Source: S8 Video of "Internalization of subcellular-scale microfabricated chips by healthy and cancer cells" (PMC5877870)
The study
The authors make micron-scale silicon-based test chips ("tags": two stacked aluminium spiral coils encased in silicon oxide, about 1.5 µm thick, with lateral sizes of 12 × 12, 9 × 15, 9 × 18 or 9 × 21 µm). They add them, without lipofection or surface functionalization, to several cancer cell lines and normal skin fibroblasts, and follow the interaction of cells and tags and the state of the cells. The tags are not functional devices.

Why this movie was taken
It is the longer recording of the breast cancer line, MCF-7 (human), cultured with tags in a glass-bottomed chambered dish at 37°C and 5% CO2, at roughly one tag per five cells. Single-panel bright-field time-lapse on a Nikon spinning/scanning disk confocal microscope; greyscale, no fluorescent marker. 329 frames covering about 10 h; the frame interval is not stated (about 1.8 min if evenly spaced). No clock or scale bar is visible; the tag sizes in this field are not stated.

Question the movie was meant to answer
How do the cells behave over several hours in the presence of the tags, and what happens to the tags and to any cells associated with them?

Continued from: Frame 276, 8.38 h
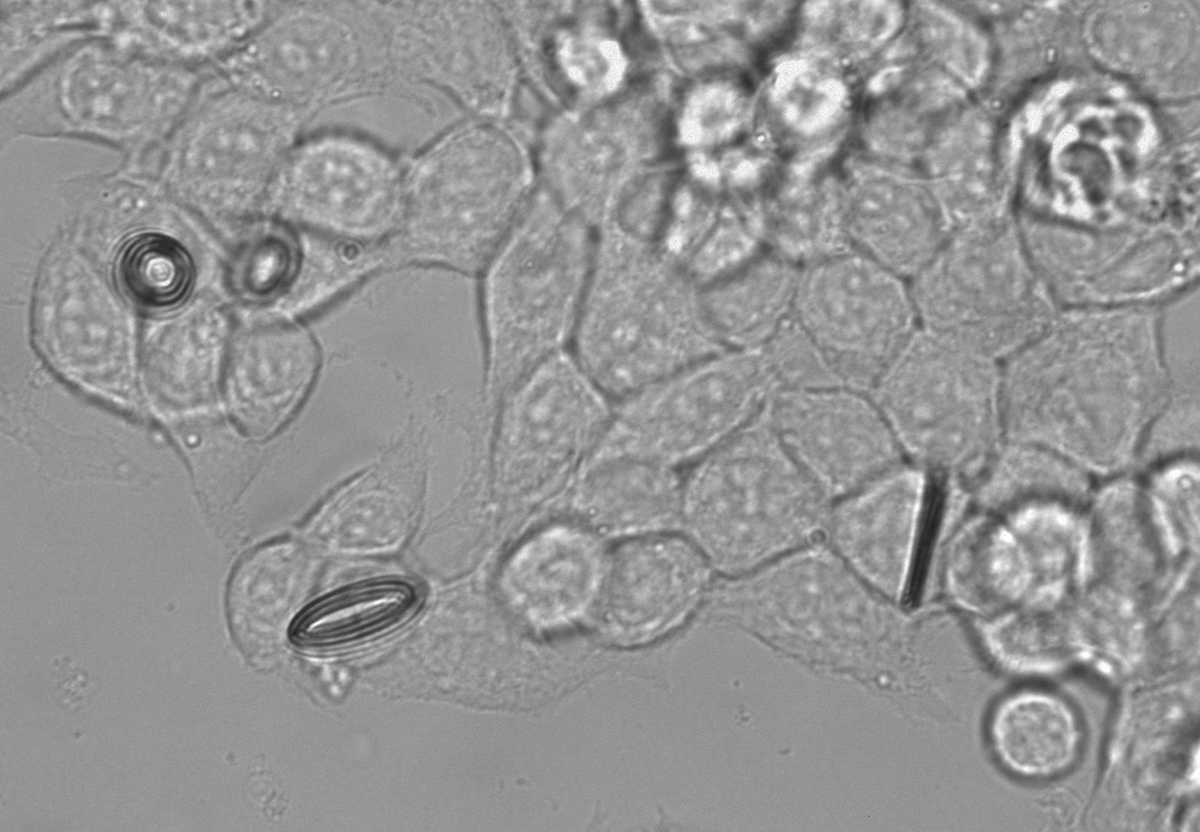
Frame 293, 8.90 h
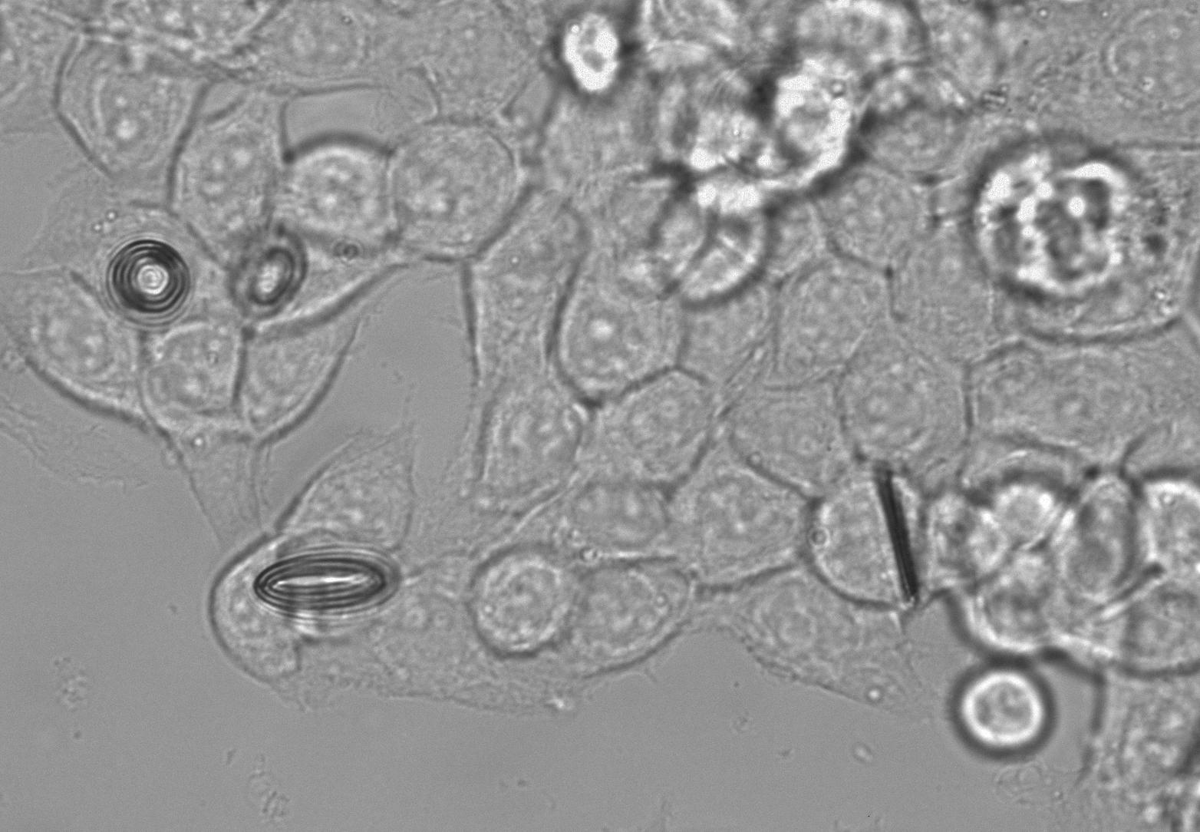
The left-hand MCF-7 island relaxes only partly after its contraction, but its remaining tail joins it to the long-tag group. The tail's tip meets that group's outer cell by about 8.45–8.6 h and persists as a thin triangular web strung between them, a new link across the open glass where an earlier tether had broken. The island's right-hand cell changes from a rounded lobe to a longer, tapered shape and its outer cell pushes outward from about 8.66 h, yet their smooth, thick free borders remain, so cortical tension is still high. Both island tags stay with their cells, the left one still face-on.

The edge-on tag pivots steadily through vertical, its upper end moving more than its lower. The cells above it shift the same way, and the one to its right becomes longer and flatter, so collective sheet movement probably levers the tag. Its own cell develops a curved, thicker border, suggesting compression or contraction, but stays intact.

The long tag turns to nearly horizontal mainly between 8.48 and 8.57 h, then holds. Its outer neighbour rounds into a smooth border before extending a lobe downward by 8.90 h.

The vacuolated, probably dying body becomes rounder as it moves further over the sheet, whose cells beneath keep intact borders. No tagged cell visibly divides or lyses.

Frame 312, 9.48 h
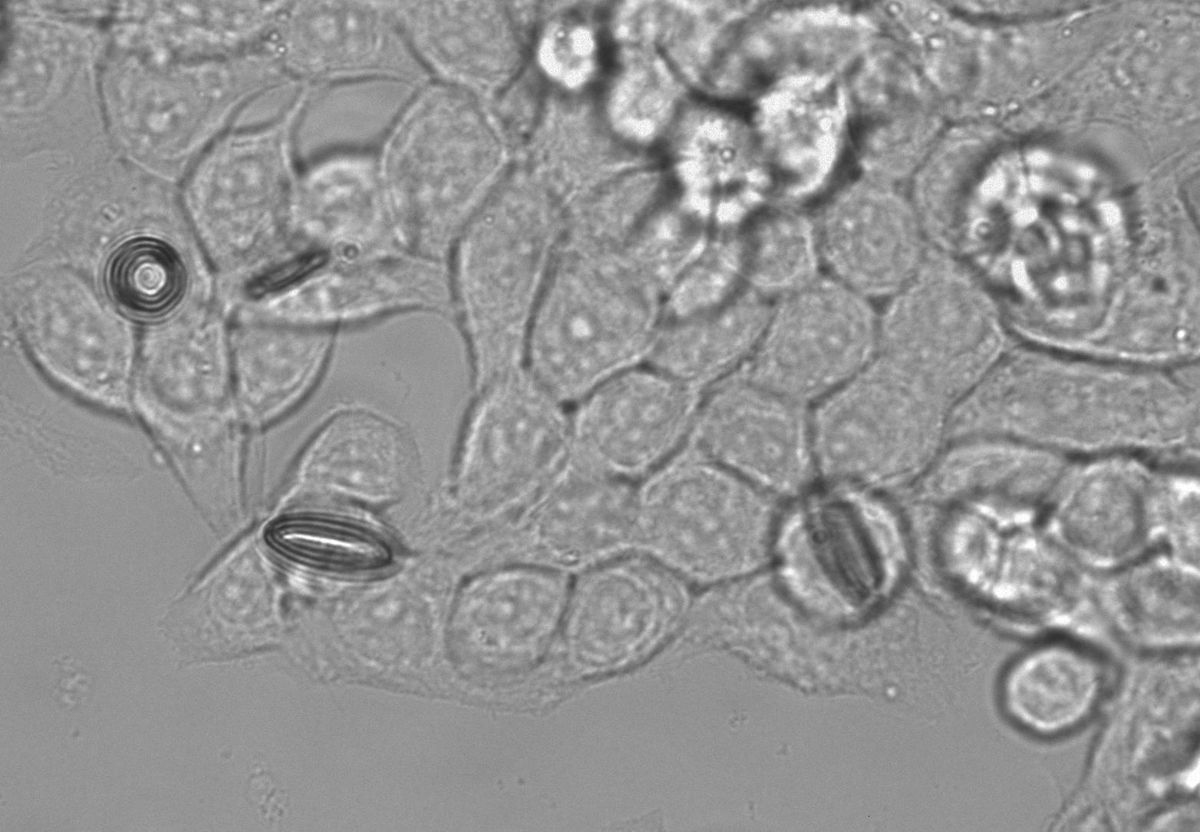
The cell carrying the edge-on tag is rounding up, so the curved border at 8.90 h was probably an early stage of contraction. From about 9.09 h its margin thickens, and by 9.48 h it is a bright, nearly circular dome with the tag opened from edge-on to tilted, wholly inside its outline. Rising cortical tension would do this. Mitotic entry is possible, as in the earlier tagged cell, but no plate is visible and the tag hides the centre, so contraction or stress remain open. The tag staying enclosed favours uptake.

The sister that had stayed round after the prolonged mitosis now flattens beside its neighbour by about 9.21 h, with a visible nucleus, so both daughters appear to recover.

The inherited tag narrows to nearly edge-on by 9.48 h. Beside the long tag, the outer neighbour spreads by 9.21 h, while the upper one draws in its pointed lamella after 9.39 h. The tag swings back as this happens, consistent with traction steering it. No tagged cell visibly lyses.

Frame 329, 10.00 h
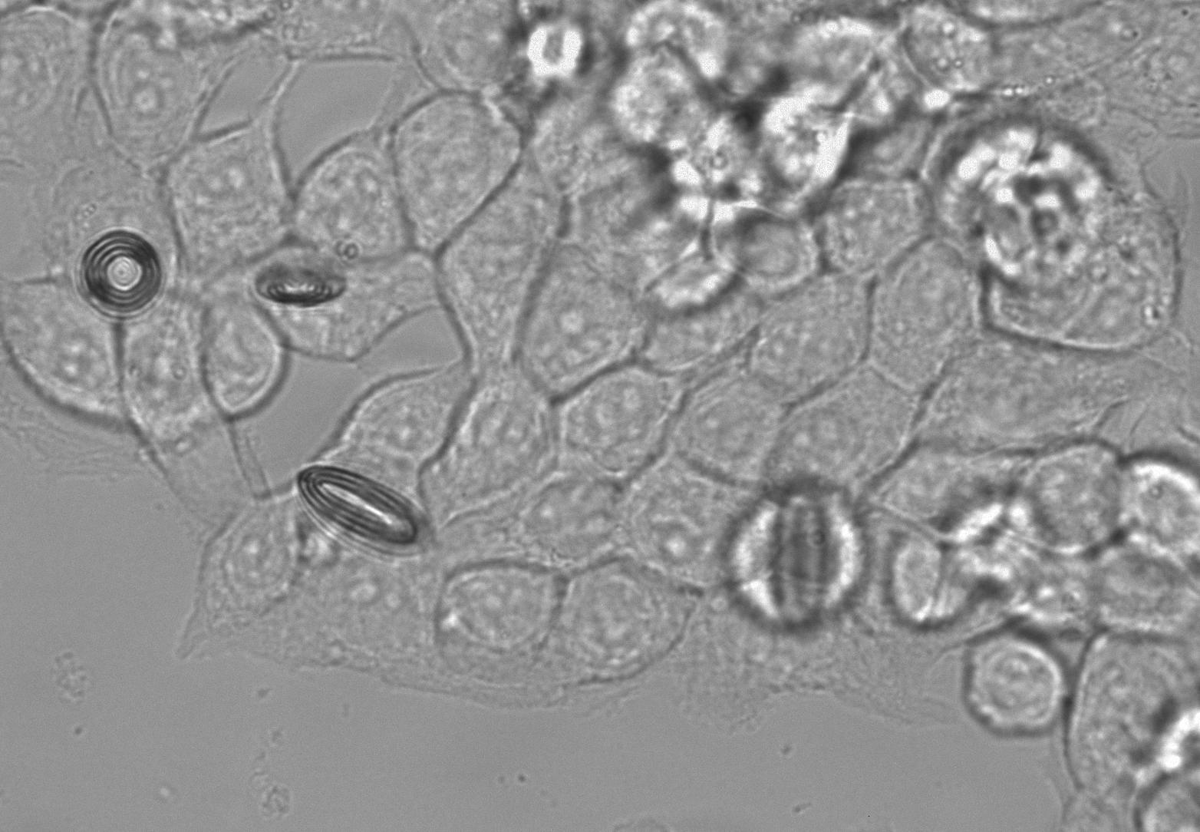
The rounded tag-carrying MCF-7 cell holds its domed shape to the end of the recording, while its tag turns upright by about 9.76 h and then stays there, inside the bright border. Sustained rounding is compatible with mitosis, but no plate or furrow appears, so its outcome remains open.

In the left-hand island, the inherited tag stays narrow until about 9.82 h, then opens as its cell broadens and the domed cell above flattens, exposing its nucleus. That neighbour is its tag-free sister, only now flat about 4.2 h after their division, so slow re-spreading here does not require a tag. Falling cortical tension probably lets both spread. The cell above the long tag also stretches toward the sheet and joins its border by 10.00 h, narrowing the gap, probably through protrusion and new cadherin contacts. The long tag steepened mainly before 9.66 h, so that joining did not start its turn.

All four followed tags remain cell-associated after 10 h, with one tagged-cell division and no visible lysis of tagged cells. The vacuolated, probably dying body stays over the sheet without visible tag.

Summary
MCF-7 cells attach, spread by protrusion and join neighbours, while cortical contraction repeatedly pulls their edges back. At 0 h most were round and loosely clustered, with tags already in contact with cells. By 1.25–2 h they were flattening, though tethers still snapped and one cell left its island. By 4–4.4 h the islands had largely fused into a sheet, probably through new cadherin contacts. It became increasingly polygonal by 7.84–10 h. The left-hand island contracted and re-spread several times, so most of its retractions were reversible.

Four untagged cells divided, at about 1.46, 4.30, 4.70 and 7.26 h; plate, anaphase and furrow were visible in the last two. One tagged cell rounded from about 5.3 h, furrowed at 5.67 h and became two by 5.70 h; its tag went whole to one daughter, which re-spread by 7.16 h. A second tagged cell rounded by 9.48 h without dividing before the end. Tags kept changing orientation, probably under traction and cortical forces. One untagged, vacuolated body, in view from about 5.5 h, was probably dying.

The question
The movie answers partly. Cells near tags continue to spread, build a sheet and divide. All four followed tags remain with cells from early contact to 10.00 h (a probable fifth left the field by about 1.07 h), and no tagged cell visibly lyses. The frames from 5.27 to 5.91 h show one tagged-cell division with unequal inheritance, and those to 7.16 h show recovery of the tag-bearing daughter. About 0.4 h from rounding to furrow gives no sign that its tag stalled mitosis.

Tags staying inside rounded outlines (5.91 and 9.48–10.00 h) favour uptake, but bright-field cannot exclude firm surface attachment, and no complete engulfment event was seen. Four tags, no tag-free control and about 10 h cannot exclude slower division or delayed toxicity.

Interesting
1. Tags turn within or against spread cells, often while neighbours spread or contract; the long tag swung about 45° within about 0.1 h near 2.5 h. A tag lying free on the glass in another breast-cell movie from the study held its angle to within 2° throughout, so cells, not the medium, probably turn them. They may act as passive reporters of traction and cortical force. Traction-force microscopy with actin and membrane labels, with and without blebbistatin, would test this.

2. The tag-inheriting daughter stayed domed for over an hour, whereas daughters born by 4.79 h flattened within about 0.8 h. Its cargo is an unlikely sole cause, because its tag-free sister stayed domed for about 4.2 h. Crowding or position at the island's edge might matter instead. Timing many tagged and untagged daughters would settle it.

3. One untagged cell stayed round for about 1.8 h before anaphase, whereas another took about 0.2 h from a clear plate to two daughters. A steady plate appeared only from about 6.6 h, so slow chromosome alignment held by the spindle checkpoint is plausible, from chromosomal instability or light stress; strong blue light delays alignment and prolongs mitosis in other human cells (PMC10620154). The delay is fairly secure, its cause unknown. Labelled chromatin and spindles, imaged at several light doses with and without tags, would separate these.

